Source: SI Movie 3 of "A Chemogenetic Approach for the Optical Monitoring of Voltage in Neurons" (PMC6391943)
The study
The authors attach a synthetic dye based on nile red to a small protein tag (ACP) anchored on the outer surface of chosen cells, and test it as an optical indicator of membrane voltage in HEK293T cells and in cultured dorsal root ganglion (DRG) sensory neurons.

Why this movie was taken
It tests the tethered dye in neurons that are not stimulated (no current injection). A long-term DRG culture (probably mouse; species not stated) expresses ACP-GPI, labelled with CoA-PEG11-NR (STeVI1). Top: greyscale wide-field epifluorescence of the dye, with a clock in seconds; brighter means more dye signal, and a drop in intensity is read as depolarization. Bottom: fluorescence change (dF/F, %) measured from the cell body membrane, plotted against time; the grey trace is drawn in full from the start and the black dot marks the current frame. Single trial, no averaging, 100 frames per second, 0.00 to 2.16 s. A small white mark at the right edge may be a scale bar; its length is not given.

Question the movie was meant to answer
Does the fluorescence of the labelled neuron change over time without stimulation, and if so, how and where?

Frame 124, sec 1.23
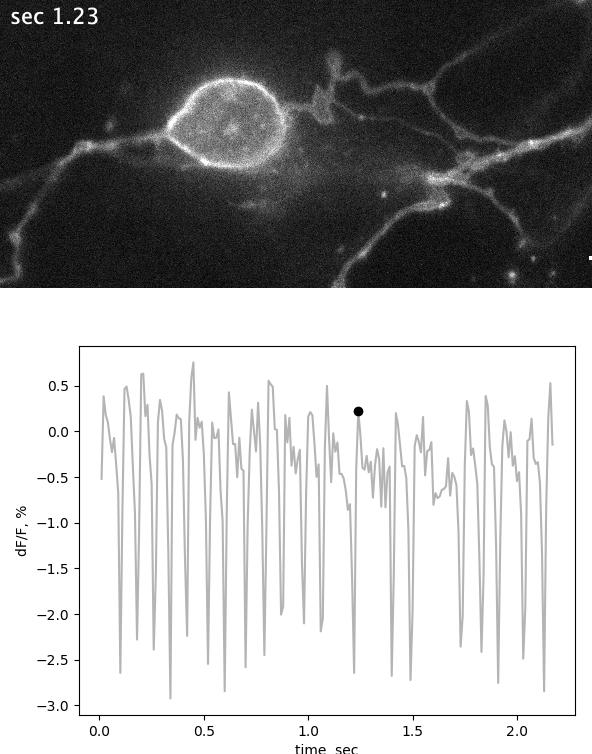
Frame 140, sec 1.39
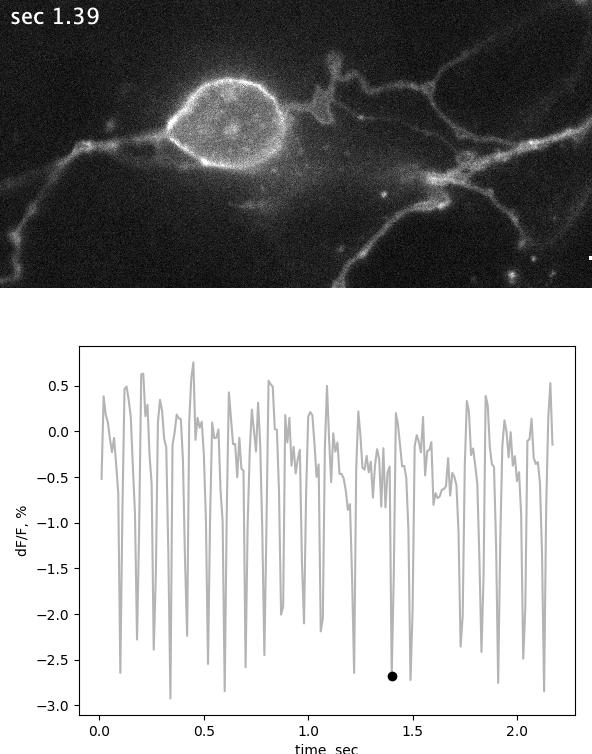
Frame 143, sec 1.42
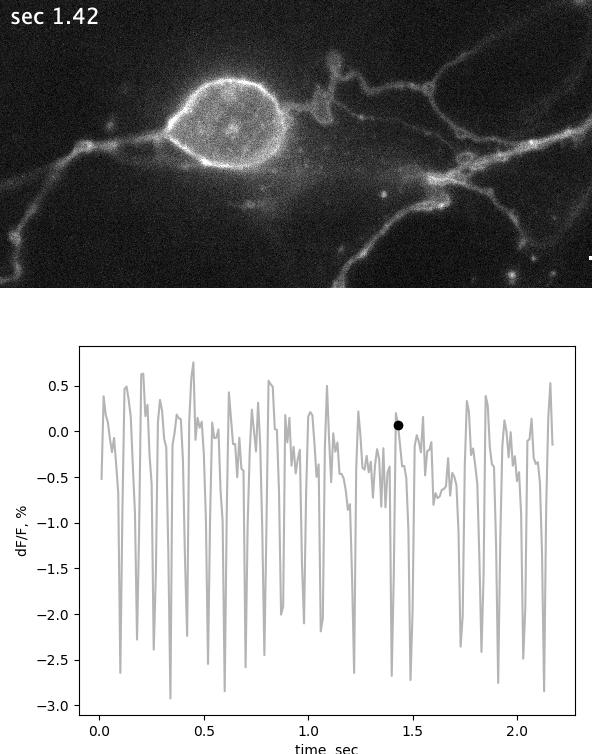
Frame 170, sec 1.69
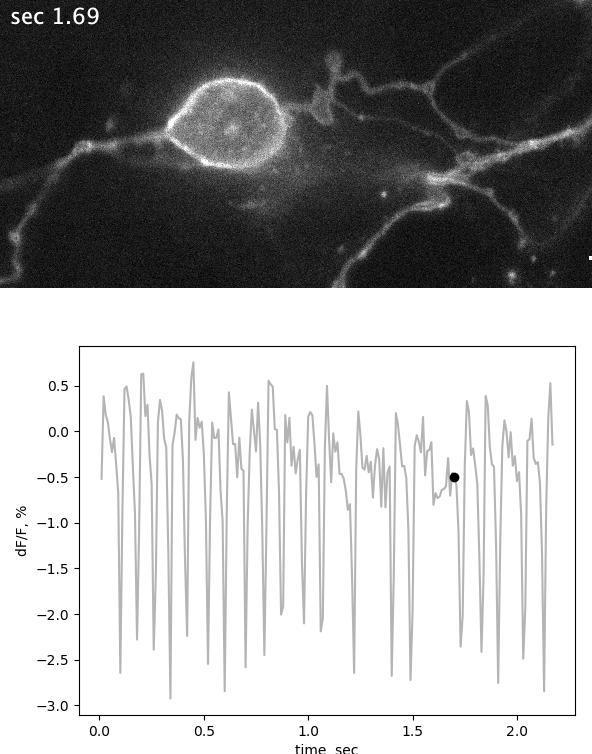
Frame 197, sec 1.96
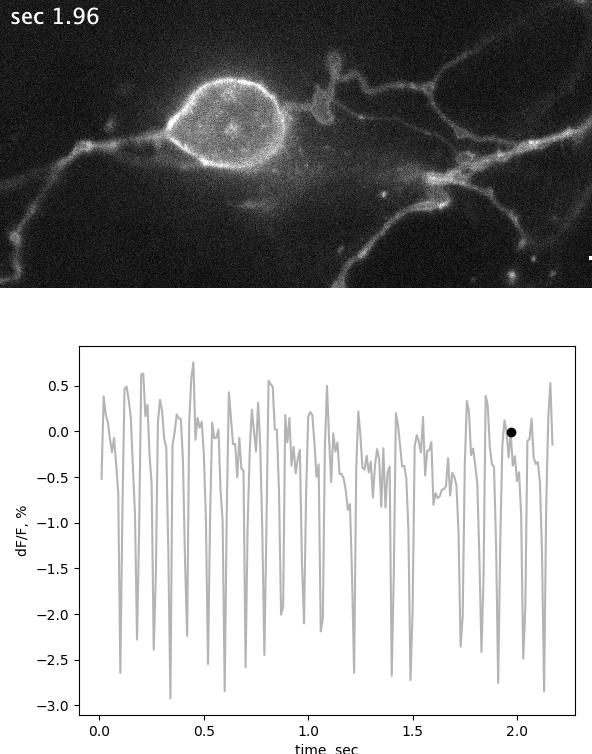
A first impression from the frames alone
Subthreshold depolarized plateau without a spike. Seen: when a spike was roughly due, the soma signal drops to about -0.6 to -0.8% and holds near -0.65% for about 50 ms without firing, then wavers near -0.5% before the sixteenth spike. Per the earlier notes, the processes dim over the same period by roughly a fifth of their spike size and the silent neurites do not. Inference: inward and potassium currents balance just below threshold, or partial sodium channel inactivation blocks the spike. A plateau this small being visible in one trial would show the dye reports subthreshold voltage too.

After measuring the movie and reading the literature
Neuron hovers below firing threshold during a pause
In one pause of about a quarter of a second, one sensory neuron's dye signal shows its cell body partly depolarized without firing, and the electrode trace published for the same recording shows a matching hump.

What cannot be tested comes first. There is no blocker, no current measurement and no full-resolution voltage file, so nothing here identifies the channels. Neither other movie can test repetition. This is one event in one cell.

The neuron fires about ten times a second. Between the spikes at frames 149 and 173 lies the longest of 19 intervals. About 110 ms after the earlier spike the soma signal drops to -0.8%, stays below -0.5% for seven frames, then wavers around -0.5% until the next spike. The first reader's description is right; I would call the shape a hump with partial recovery.

The soma dimming stands four standard errors below other quiet frames after correcting for correlated noise; against only the frames just before, it is weaker (z -1.9). Background does not follow and the cell does not move. The neuron's processes sit at about the same fraction of their spike size as the soma, 0.26-0.31. But no single process shows a significant step at frame 160, and one of two silent neurites is slightly low, so the optical evidence for a step reaching the processes is incomplete. Small quiet-time fluctuations are shared between soma and its processes (r about 0.4), not with silent neurites or background.

The deciding test, an electrode recording, is already printed. Figure 4 shows this cell with a patch pipette. Of 20 optical spikes, 13 land on separate printed voltage spikes, 6 on strokes merged by the small image, and 1, at frame 203, on a bump without a visible spike. That mismatch is unexplained and may be a plotting loss. In the pause itself the voltage ramps up, peaks near frame 161 without a spike, sags, and rises into the next spike, as the dye does. Its height, roughly a fifth to a quarter of a spike, is a thumbnail reading.

The level is not special: all three intervals of 16 or more frames reach it, but only this one holds it for seven frames without firing. The simplest account is an ordinary pre-spike ramp that nearly reached threshold and lingered. A balance of persistent sodium and M-type potassium currents is plausible from other DRG work but untested here, as are sodium-channel inactivation and subthreshold oscillation.

That the dye reports subthreshold voltage is the paper's own claim, in its abstract and conclusion. SI Figure 7 shows a small spikeless voltage hump in another neuron that the related dye hardly registers, a reminder that small events are near the detection limit. The event is real, familiar and already plotted in the source.

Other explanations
1. Baseline drift or bleaching. For: the quiet level drifts over the movie and the local step is weak (z -1.9). Against: return to +0.3% right after the next spike, flat background, matching voltage hump. 0.04.
2. Motion, focus or lamp change. For: one silent neurite slightly low. Against: below 0.02 px displacement, flat background, voltage hump. 0.01.
3. Noise. For: modest corrected significance. Against: 12 low frames and the electrode. 0.02.
4. A spike missed by 10 ms frames. Against: all 20 detected spikes give about -2 to -2.9%, and no spike is printed in the gap. Below 0.01.
5. Given a real depolarization, other mechanisms, none tested: partial sodium-channel inactivation (about 0.15), one cycle of a subthreshold oscillation (about 0.15), electrode leak (about 0.1).

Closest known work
PMC6391943 (opened; source and nearest): same cell and recording, event plotted in voltage and dye, subthreshold detection claimed. Left as new: only a rough plateau/spike ratio by region. 
PMC3081829 (opened): spontaneous firing and subthreshold oscillations in compressed rat DRG neurons, abolished by riluzole. Same kind of subthreshold depolarization in DRG neurons; differs in being ~78 Hz sinusoidal, injured A-type cells, electrode only. 
PMC5468463 (passages read): M-current opposes persistent sodium current below threshold in nociceptor-like DRG neurons and models; the proposed balance, not shown in this cell. 
PMC6783012 and PMC6758504: tried, not available, not used as tests.

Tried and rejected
Drift, motion, saturation and background as causes. Uncorrected significance (z about -7), replaced by the autocorrelation-corrected value (-4). Halo region: inconclusive. Movies 1 and 2 as replicates: wrong experiment. Converting dye to millivolts from Movie 1: step timing not resolved. The frame-203 mismatch between optical spike and printed voltage may come from plotting or downsampling; the thumbnail cannot settle it. Two Amir papers on DRG oscillations could not be opened.

